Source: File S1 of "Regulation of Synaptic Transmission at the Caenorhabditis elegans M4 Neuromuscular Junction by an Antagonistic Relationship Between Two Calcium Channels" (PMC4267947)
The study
The authors study how the muscles of the worm's feeding organ, the pharynx, are excited. They work with mutants of eat-5, which encodes an innexin (gap junction protein), look for mutations that change how these mutants grow on the E. coli strain DA837, and count contractions (pumps) of the terminal bulb.

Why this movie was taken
It is one of a set showing feeding movements in first-stage (L1) larvae of different genotypes. File S1 is cited together with File S2 where wild type and eat-5 are compared; it is probably the wild type, but the file has no caption or label, so the genotype is unsure. The L1, 1 to 3 h after hatching, was mounted with DA837 bacteria on an agar pad and filmed in DIC with a 63x NA 1.4 objective. Greyscale, single panel, no fluorescent marker. Downsampled to 640 x 480; no clock or scale bar, and frame interval not stated. Many frames are repeats (about 496 distinct of 1998). The paper calls the anterior pharynx the corpus and the posterior pharynx the terminal bulb; neither is labelled in the frames.

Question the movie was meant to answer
How often do the corpus and the terminal bulb contract, and how are their contractions related in time?

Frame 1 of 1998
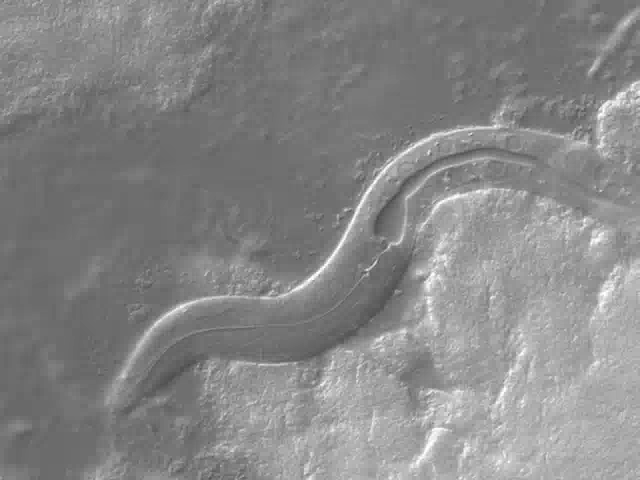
The pharynx of this young larva is probably between pumps: its lumen is a thin, closed line running back from the mouth end, which is what relaxed muscle produces. At the rear, the line becomes jagged where the cuticular grinder of the terminal bulb lies, then leads through the valve into the wider intestinal lumen. A single frame cannot exclude a brief pause in feeding.

The pharynx is a muscular tube with radially arranged filaments, so contraction pulls the three-sided lumen open. From other work, corpus contraction sucks in liquid and bacteria, and relaxation expels the liquid while retaining the bacteria. Terminal bulb contraction turns the grinder plates, which break up the cells and pass the debris to the intestine. Between them, the isthmus carries food back by peristalsis, which depends on the motor neuron M4.

In wild type, the corpus and terminal bulb contract nearly together, because excitation spreads from muscle to muscle through gap junctions. Loss of the innexin EAT-5 uncouples them. The movie therefore tests whether each corpus opening is matched by a grinder movement. This animal is probably wild type, so I would expect close matching, but the timing has to come from later frames. Bacteria surround the worm, so food is available.

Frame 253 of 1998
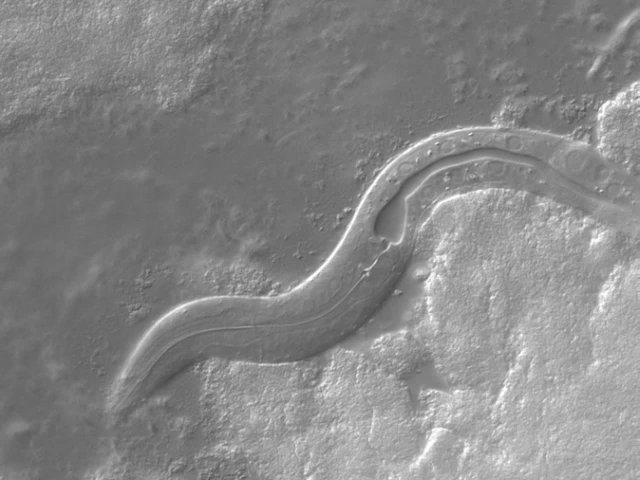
The pharynx pumped steadily through this interval, about 13 times, and is relaxed again in the current frame just after a pump. In each cycle the corpus muscles pulled their thin lumen into a bright-edged channel, widest in the fullest pumps, and the grinder plates swung out of their jagged resting outline toward the intestine. Most openings filled only one distinct image, and successive pumps lay four to six images apart, so this is a regular feeding rhythm.

The grinder moved in every cycle, which fits excitation shared between the muscles and the presumed wild type. The corpus recovered first: in several cycles it had already closed while the grinder was still turned and the front of the isthmus still slightly open. In other work too, the corpus relaxes before the terminal bulb (PMC2795780).

The rear isthmus stayed closed during pumps. After one pump about midway it opened briefly just ahead of the terminal bulb, probably a peristaltic contraction carrying food back. The body held its posture, so these movements came from pharyngeal muscle.

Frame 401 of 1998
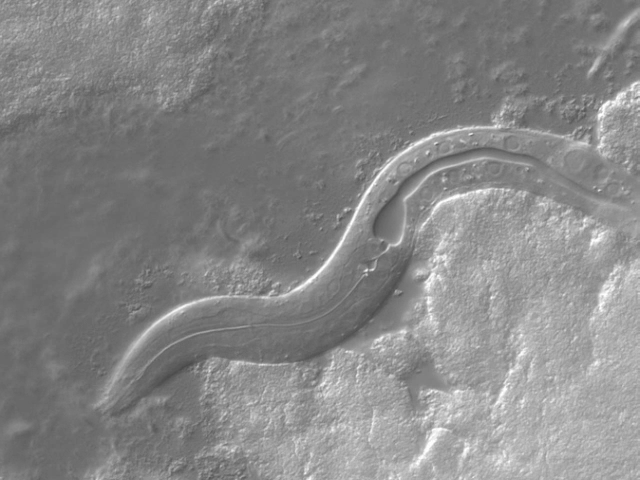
The pharynx kept pumping, eight times including the pump now under way. Most cycles showed the corpus opened into a broad channel with the grinder turned in the same image. One was caught only late, with the corpus already closed while the front of the isthmus was open and the grinder displaced. Spacing was again mostly four to six images, with one pause of seven.

Now the corpus lumen is partly open and the grinder has just begun to leave its jagged outline; both were at rest one image earlier, so this is probably the rising phase of a pump.

Just before it, the isthmus worked on its own. After the previous pump, a short opening appeared in the middle of the isthmus and then reached the terminal bulb, while the corpus was closed. This is isthmus peristalsis, which in other work always follows a pump and moves food to the grinder under M4 control (PMC6499512).

Late in the interval the head began to extend, probably through body-wall muscles, and the pharynx slid slightly forward inside the still body.

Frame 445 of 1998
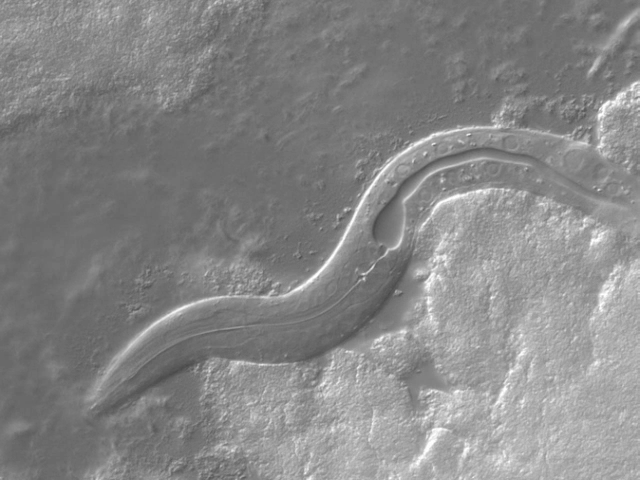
The pharynx finished the pump caught in the previous frame, pumped fully twice more, and is now at rest one image after the second. As the first pump ended, the corpus closed while the grinder was still turned toward the valve, so the corpus relaxed before the terminal bulb. Both later pumps opened the corpus into a broad, sharply edged channel, and the grinder lost its jagged outline in the same image; each was over by the next image. Corpus and terminal bulb remain matched one to one, at about five images per pump.

The head meanwhile extended and flattened its curve, probably through body-wall muscles. The body wall beside the terminal bulb stayed in place, but the grinder and the front of the intestine slid slightly forward inside it. The pharynx is therefore pulled along when the head stretches. This slow slide is easily told from a pump, which changes the grinder's shape abruptly and reverses at once.

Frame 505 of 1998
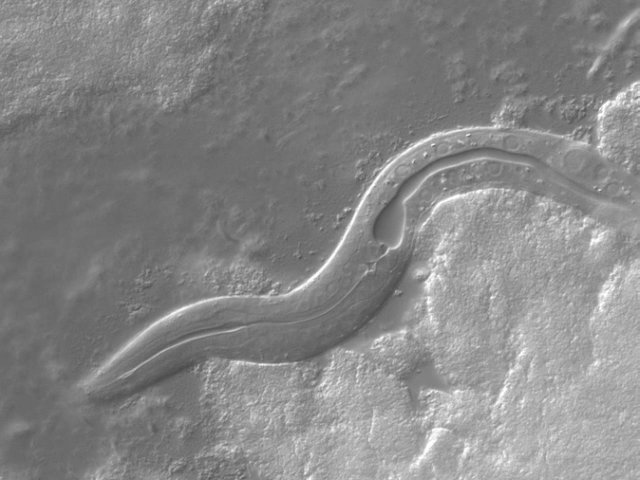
The pharynx pumped three times in this interval, and the current frame catches the third near its widest. The corpus muscles have pulled their lumen into a broad, sharply edged channel, and the grinder has lost its jagged outline and lies closer to the valve, so the terminal bulb is contracting too. The two earlier openings were narrower, but the grinder turned in both, and it was still turned one image later when the corpus had closed. They were therefore matched pumps caught before or after their peak, not weak corpus contractions alone.

Between the first and second pumps the isthmus carried out a peristaltic contraction: its rear half opened as a thick line running into the terminal bulb, then closed from front to back over two images while the corpus stayed shut. Only this wave opens the rear isthmus; during the current pump it is thin.

The head straightened slightly, probably through body-wall muscles, and the pharynx slid a little farther forward with it.

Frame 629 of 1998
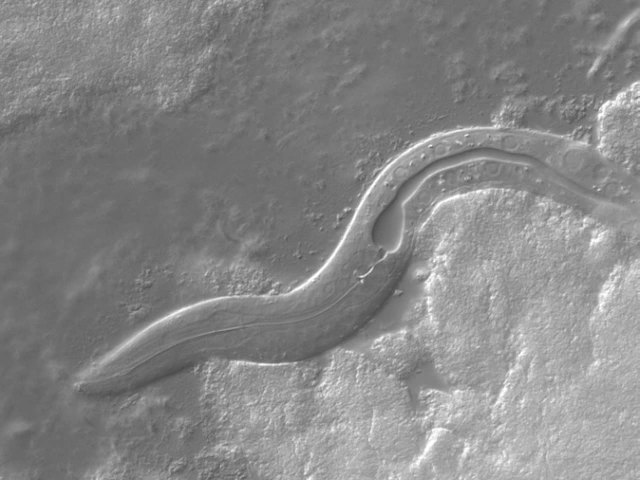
The pharynx completed the previous pump and made seven more, four to five images apart for the most part, before the present rest. In every cycle the grinder left its jagged outline with the corpus opening. Two openings looked partial, but the grinder was turned in those images and remained so in the next, after the corpus had closed, so they were ordinary pumps sampled off their peak.

The isthmus was unusually active: three of the seven pumps were followed within two images by peristalsis. Each time the rear isthmus lumen opened into a thick, dark-edged line just ahead of the terminal bulb and closed again, while the corpus was shut. The third wave filled two successive images and was among the strongest. Food had probably gathered at the front of the isthmus and was being passed to the grinder, presumably under M4 control, although no food is resolved in the lumen.

Late in the interval the head extended and the nose swung away from its earlier bend, probably through body-wall muscles.

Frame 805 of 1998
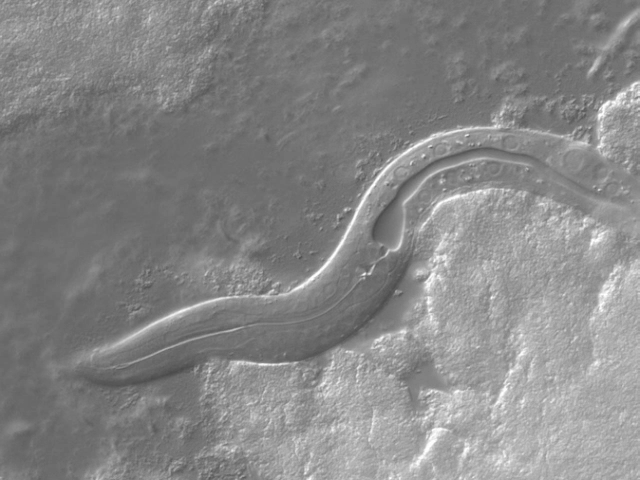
The pharynx pumped ten times in this interval, counting the pump caught in the current frame. Now the corpus lumen is bright and clearly widened and the grinder has turned out of its resting outline, so both regions are contracting. The grinder moved in all the earlier cycles as well. In two of them the sampled image shows the corpus already closed while the grinder is fully displaced, again placing corpus relaxation ahead of terminal bulb relaxation. In a few others the grinder had shifted slightly in the image before the corpus visibly opened, so the bulb does not simply follow the corpus at the start of a pump.

The rhythm was mostly three to six images per pump, with one true rest of seven images during which corpus, isthmus and grinder were all still.

Two pumps were followed by isthmus peristalsis; in the clearer one a short opening appeared mid-isthmus and reached the terminal bulb one image later. The nose extended and left focus, probably through head body-wall muscles.

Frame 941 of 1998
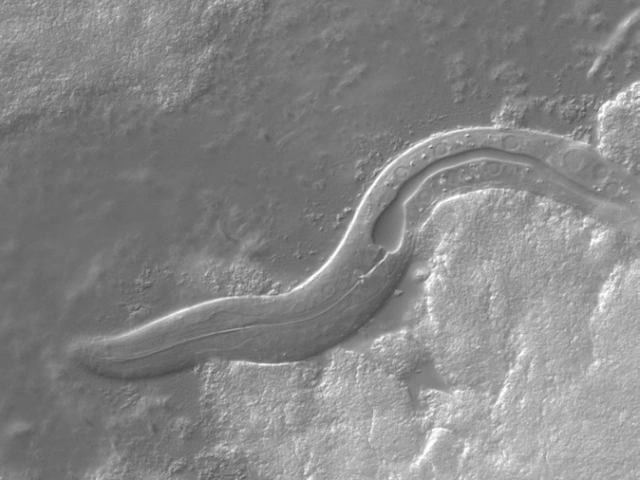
The pharynx pumped seven times, four to six images apart, and the current frame catches the end of the last pump: the corpus lumen has closed, but the front of the isthmus is still slightly open and the grinder has not fully returned to its jagged outline. The grinder's alternation between jagged and smoother outlines through the interval is the pump cycle itself. Each smooth outline comes with a corpus opening in the same image, or with a corpus that has only just closed. There is no sign of the terminal bulb beating independently.

Two of the pumps were followed by isthmus peristalsis, seen as a brief thickening of the rear isthmus lumen that ran into the terminal bulb while the corpus was shut. The corpus and front isthmus load food with every pump, whereas the rear isthmus delivers it only now and then.

The head straightened, held, then bent at the nose, probably through body-wall muscles. The pumping rhythm did not visibly change with it.

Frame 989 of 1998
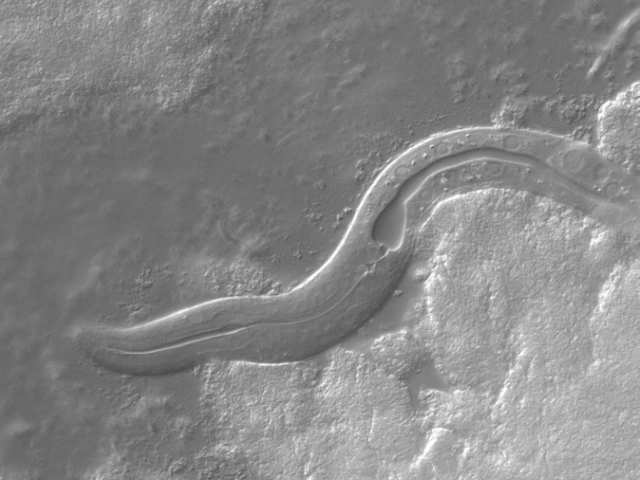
The pharynx kept its rhythm, with three pumps four to five images apart, and the current frame shows the third near its widest. The corpus muscles have pulled their lumen into a broad, sharply edged channel. The opening is strongest in the corpus and fades into the front of the isthmus, while the rear isthmus stays thin. In other work, the front halves of the isthmus muscle cells contract with the corpus during a pump and the rear halves do not (PMC6499512). The grinder has lost its bright jagged outline and its fragments sit closer to the valve, so the terminal bulb is contracting too.

The first two pumps were caught with the corpus only partly open. One image later the corpus had closed while the grinder was displaced, so they were shared contractions sampled early rather than corpus twitches without the bulb.

The head extended, then bent and drew back, probably through body-wall muscles. It barely moved as the lumen opened, so refocusing cannot explain the present pump.

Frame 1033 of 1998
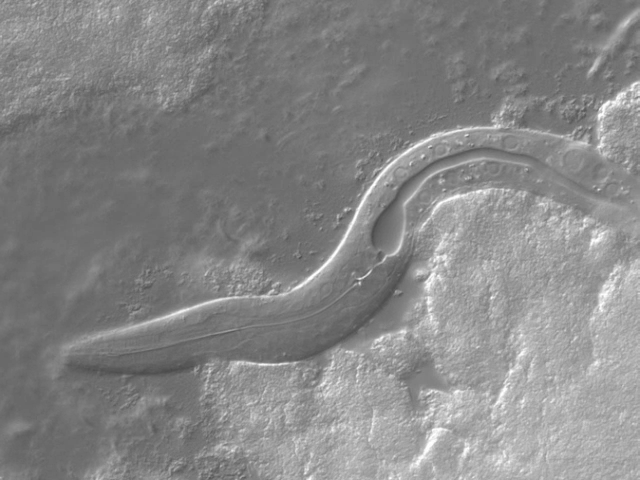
The pharynx finished the pump caught in the previous frame, made two more, and is now at rest. After the first pump the corpus lumen fell to a thin line by the next image, and the rear isthmus then opened into the terminal bulb for about two images, a peristaltic contraction following a pump. The corpus reopened into a clear channel only three images after the previous pump, with the grinder turned again. The third pump was caught late: the grinder was displaced toward the valve while the corpus had already closed.

The smooth grinder outline seen with a closed corpus is therefore the tail of a shared pump and not an unmatched terminal bulb contraction. The fast corpus closure probably reflects rapid repolarization, which in other work is helped by the inhibitory motor neuron M3, and the corpus normally relaxes before the bulb (PMC2795780).

The head extended as the first pump ended, probably through body-wall muscles, then held nearly still, so posture did not drive these changes.

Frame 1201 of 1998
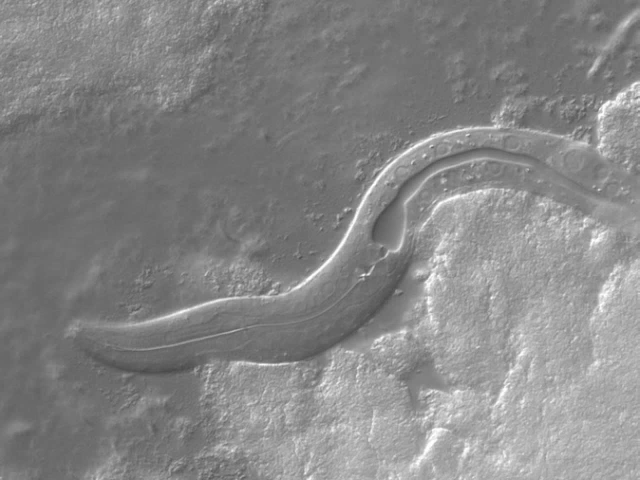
The pharynx pumped steadily, ten times including the pump that is starting now, at four to five images per cycle. Most cycles showed the corpus opened into a channel, broad in the fullest pumps, and in all of them the grinder turned toward the valve. The first pump was caught after the corpus had closed but before the grinder had returned.

Now the corpus lumen is sharper and slightly wider and the grinder has begun to leave its resting outline; both were at rest one image earlier. This is probably the rising phase of a shared pump.

Around the middle of the interval, one pump was followed by isthmus peristalsis: the rear isthmus lumen thickened just ahead of the terminal bulb and closed again within two images, with the corpus shut. Only one of the ten pumps was clearly followed by such a wave, so most pumps load the front of the pharynx without a visible transfer to the grinder.

The head bent, extended and bent again, probably through body-wall muscles, without interrupting the rhythm.

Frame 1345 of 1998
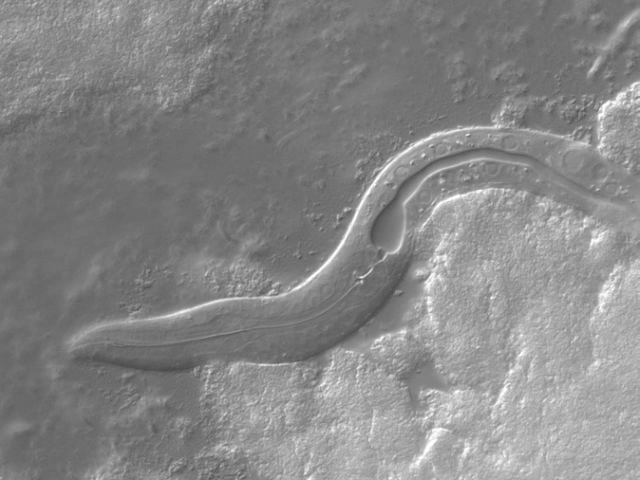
The pharynx completed the pump that was starting in the previous frame, made seven more, and is now at rest. As that first pump ended the corpus was closed while the front of the isthmus was open and the grinder fully turned. Among the pumps that followed, two opened the corpus as widely as any so far, with the grinder displaced in the same image, and the others were sampled nearer the start or end of the cycle. The terminal bulb took part every time.

One cycle shows how the two regions are timed. The grinder had already begun to shift while the corpus lumen was still closed, and one image later the corpus was closed again with the grinder fully displaced. The corpus opening fell between the two images. The bulb therefore starts at about the same time as the corpus, perhaps slightly earlier, and stays contracted longer.

Late in the interval, one pump was followed by a rear isthmus opening that ran into the terminal bulb, another peristaltic contraction. The head extended and the nose swung over, probably through body-wall muscles.

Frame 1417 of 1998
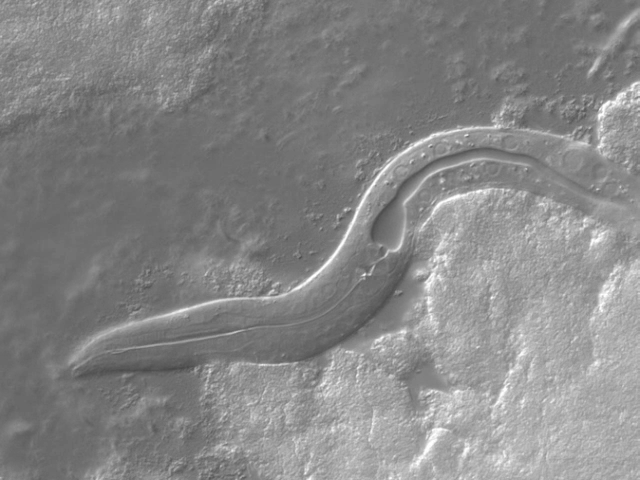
The pharynx pumped four times in this interval, and the current frame catches the fourth. The corpus lumen is bright, sharp and clearly widened, and the grinder has left its resting outline, so corpus and terminal bulb are contracting together.

The first two pumps were caught early, with the corpus only slightly open and the grinder just beginning to turn. One image later the corpus had closed and the grinder was fully displaced. What looked like a grinder movement with the corpus barely open is thus the later phase of the same pump, and the corpus again relaxed first. The third pump showed a clearly widened corpus with the grinder turned in the same image. Five to six images separated the pumps, slightly slower than before.

No rear isthmus wave is visible here, so these pumps brought no clear transfer of food to the grinder.

The head swung back and forth, probably through body-wall muscles, while the body around the terminal bulb stayed put. Corpus and grinder kept their timing through these swings, so tilt does not explain the openings.

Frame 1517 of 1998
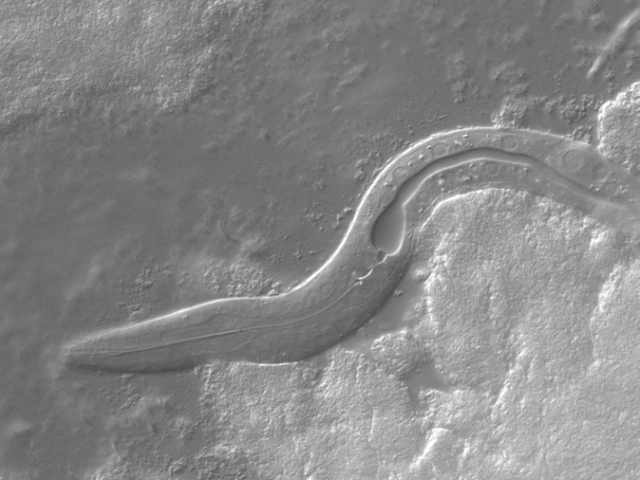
The pharynx pumped five times in this interval and is now at rest, three images after the last pump. In three of the pumps the corpus muscles pulled their lumen into a broad channel, and the grinder lost its jagged outline in the same image. The other two were caught late: the grinder was displaced toward the valve and the front of the isthmus open, while the corpus had already closed. All five are matched pumps, as expected if excitation passes between the muscles.

The pump in the previous frame had ended by the next image, and the first of these five came four images after it, so it was a separate contraction. Spacing of four to five images makes the rhythm regular, and most openings were over within one image.

After the third pump the lumen of the middle and then rear isthmus opened faintly, a weak peristaltic contraction at most.

The head straightened from its bend, probably through body-wall muscles, and was nearly still around the last pumps, which rules out tilt as their cause.

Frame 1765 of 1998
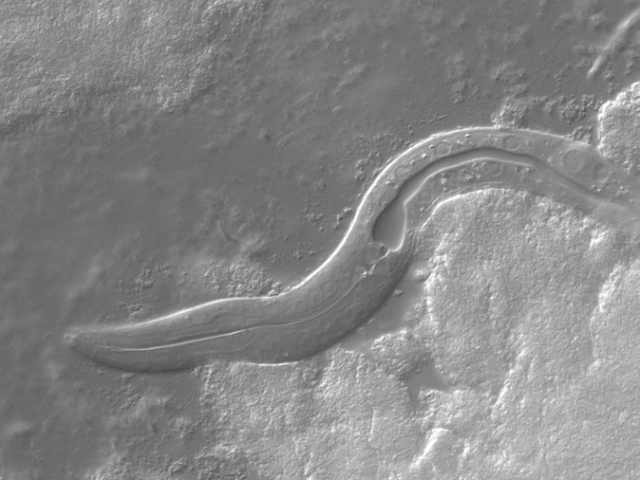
The pharynx pumped 13 times in this interval, counting the pump now under way. The corpus muscles have pulled their lumen into a wide, bright-edged channel and the grinder has lost its jagged outline, so the terminal bulb is contracting too. The earlier cycles were three to six images apart, and the grinder turned in every one. The changes from a jagged to a smoother grinder outline are these pumps.

Just before the current pump the pharynx did rest: corpus, isthmus and grinder were all still for eight images, giving the longest gap between pumps so far. Both regions stopped together and restarted together, as coupled muscles should. Rest could mean a brief lull in the drive from the MC motor neurons, which set the fast rate in other work (PMC6499512), but nothing here reports their activity.

Two pumps were followed by only faint openings of the rear isthmus, so peristalsis was weaker or rarer than earlier in the movie.

The head's swings probably come from body-wall muscles, independently of pumping.

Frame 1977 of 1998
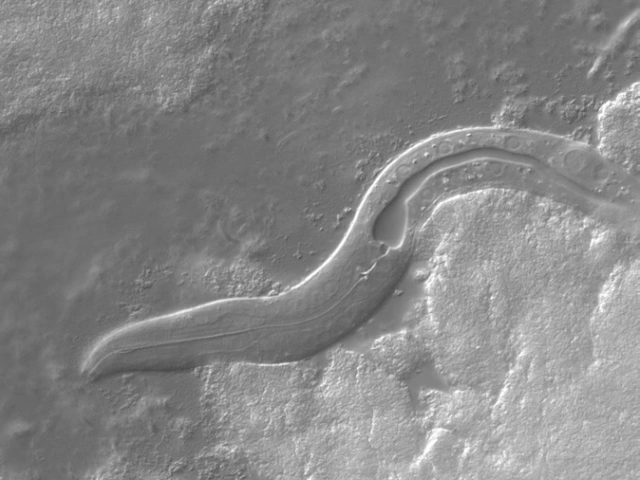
The pharynx finished the previous pump, made eleven more, and has now been at rest for a few images. The corpus opened visibly in six of these. In the other five the sampled image shows the corpus closed, the grinder displaced toward the valve and, in most, the front of the isthmus open, so the pump was caught in its late phase. As the last pump ended the corpus closed while the grinder was still turned, and then both came to rest.

The nose swung to the opposite side at the end, probably through body-wall muscles, and the pharynx drew slightly back inside the body.

Across the movie so far, about 105 pumps occurred at roughly one per 4.7 distinct images. Every visible corpus opening came with a grinder change in the same or the next image, which supports coupled excitation and fits the presumed wild type without proving gap junction transmission. The corpus relaxed before the terminal bulb. Isthmus peristalsis followed about one pump in eight, mostly in the first two thirds. The rate per second stays unknown.

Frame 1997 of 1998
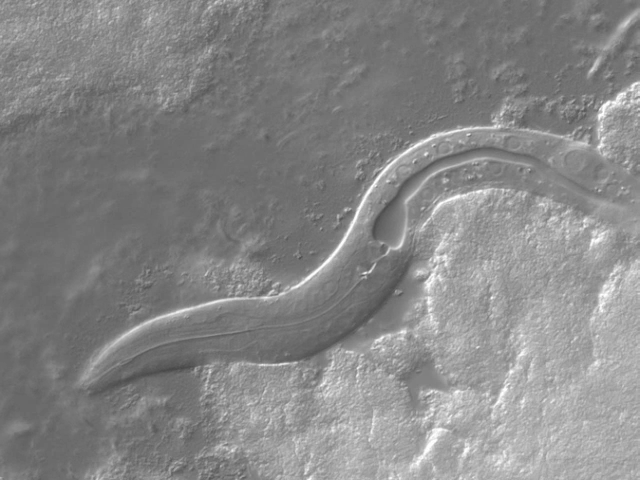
The pharynx stayed at rest through the end of the movie. The corpus muscles kept their lumen closed to a thin line back from the mouth, the isthmus stayed thin, and the grinder held its jagged outline forward of the valve. Counting from the last pump, shortly before this interval, nine distinct images have passed without a contraction, about twice the usual gap and equal to the longest earlier one. This is a real but short pause; the movie ends before pumping resumes. Corpus and terminal bulb were quiet together, which is compatible with coupling but does not test it.

The head meanwhile kept moving. The sharp hook at the nose eased into a longer, smoother curve as the tip swung farther to the same side, probably through head body-wall muscles, while the body around the terminal bulb stayed put. The lumen bent with the head without widening, again showing that head bending alone does not open the corpus.

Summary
The pharynx feeds as a muscular pump. Its radial muscles open the corpus lumen to take in bacteria; terminal bulb contraction turns the grinder that breaks them. In other work, electrical coupling lets corpus and terminal bulb contract together, and M4 drives isthmus peristalsis (PMC6499512).

The pharynx pumped steadily almost throughout, about 105 times, with a median gap of five distinct images (one distinct image per four file frames). Examples of wide pumps are 37, 249, 505, 729, 989, 1241, 1485 and 1945. A wide opening usually filled a single image. The front of the isthmus opened with the corpus; the rear did not. Rests were short: seven images after 361, 441, 729 and 1325, nine after 1729, and from 1961 to the end.

The isthmus also showed peristalsis. The rear lumen opened ahead of the terminal bulb within one or two images of a pump, clearly about 13 times (101, 397, 477, 545, 577, 609–613, 681, 781, 837, 913, 997, 1105, 1317) and faintly a few times later.

The head swung throughout, probably through body-wall muscles. The body wall around the terminal bulb held still, but the pharynx slid slightly forward as the head extended (373–600) and partly back near the end.

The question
The movie largely answers this. Corpus and terminal bulb contract one for one: all 89 visible corpus openings came with a grinder change in the same image (86) or the next. In about 16 further cycles the image shows the grinder displaced with the corpus not visibly open (for example 345, 713, 1221, 1841); these fall in rhythm, mostly with the front isthmus open, so they are probably pumps sampled late. The partial openings at 401, 1201 and 1353 are early phases of shared pumps.

The corpus relaxes first, then the front isthmus and terminal bulb (401–405, 1353–1357), as in electrical recordings (PMC2795780). At onset they are nearly simultaneous; in some pumps the grinder had begun to shift before the corpus visibly opened (1217, 1837).

In the companion File S2, probably the eat-5 mutant, many wide corpus openings left the grinder still (its frames 37, 641, 929, 1053, 1213, 1829). The matching here therefore fits the presumed wild type and a need for EAT-5, though neither file is labelled. The rate is about one pump per 4.7 distinct images; it cannot be given per minute because the frame interval is unknown.

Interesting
First, terminal bulb contraction seems to bracket the corpus opening, starting at about the same time or slightly earlier and ending later. The later end is well supported, the earlier start less so. Holding the grinder closed while the corpus empties might keep food from flowing back. Faster imaging with muscle calcium reporters would test this.

Second, clear peristaltic waves clustered between 397 and 1105, and were rare before and faint after, although pumping rate hardly changed. M4 activity or the amount of food in the front isthmus may have varied. The clustering is fairly sure, its cause is not. Imaging calcium in M4 while feeding beads would distinguish these.

Third, the intestinal lumen just behind the valve stayed wide and smooth, with no obvious intact bacteria, although food lay around the worm and pumping was regular. Grinding may be efficient, or little food may be arriving while liquid fills the lumen. Confidence is low, since DIC shows one focal plane. Feeding fluorescent bacteria or beads would measure transport and breakage.

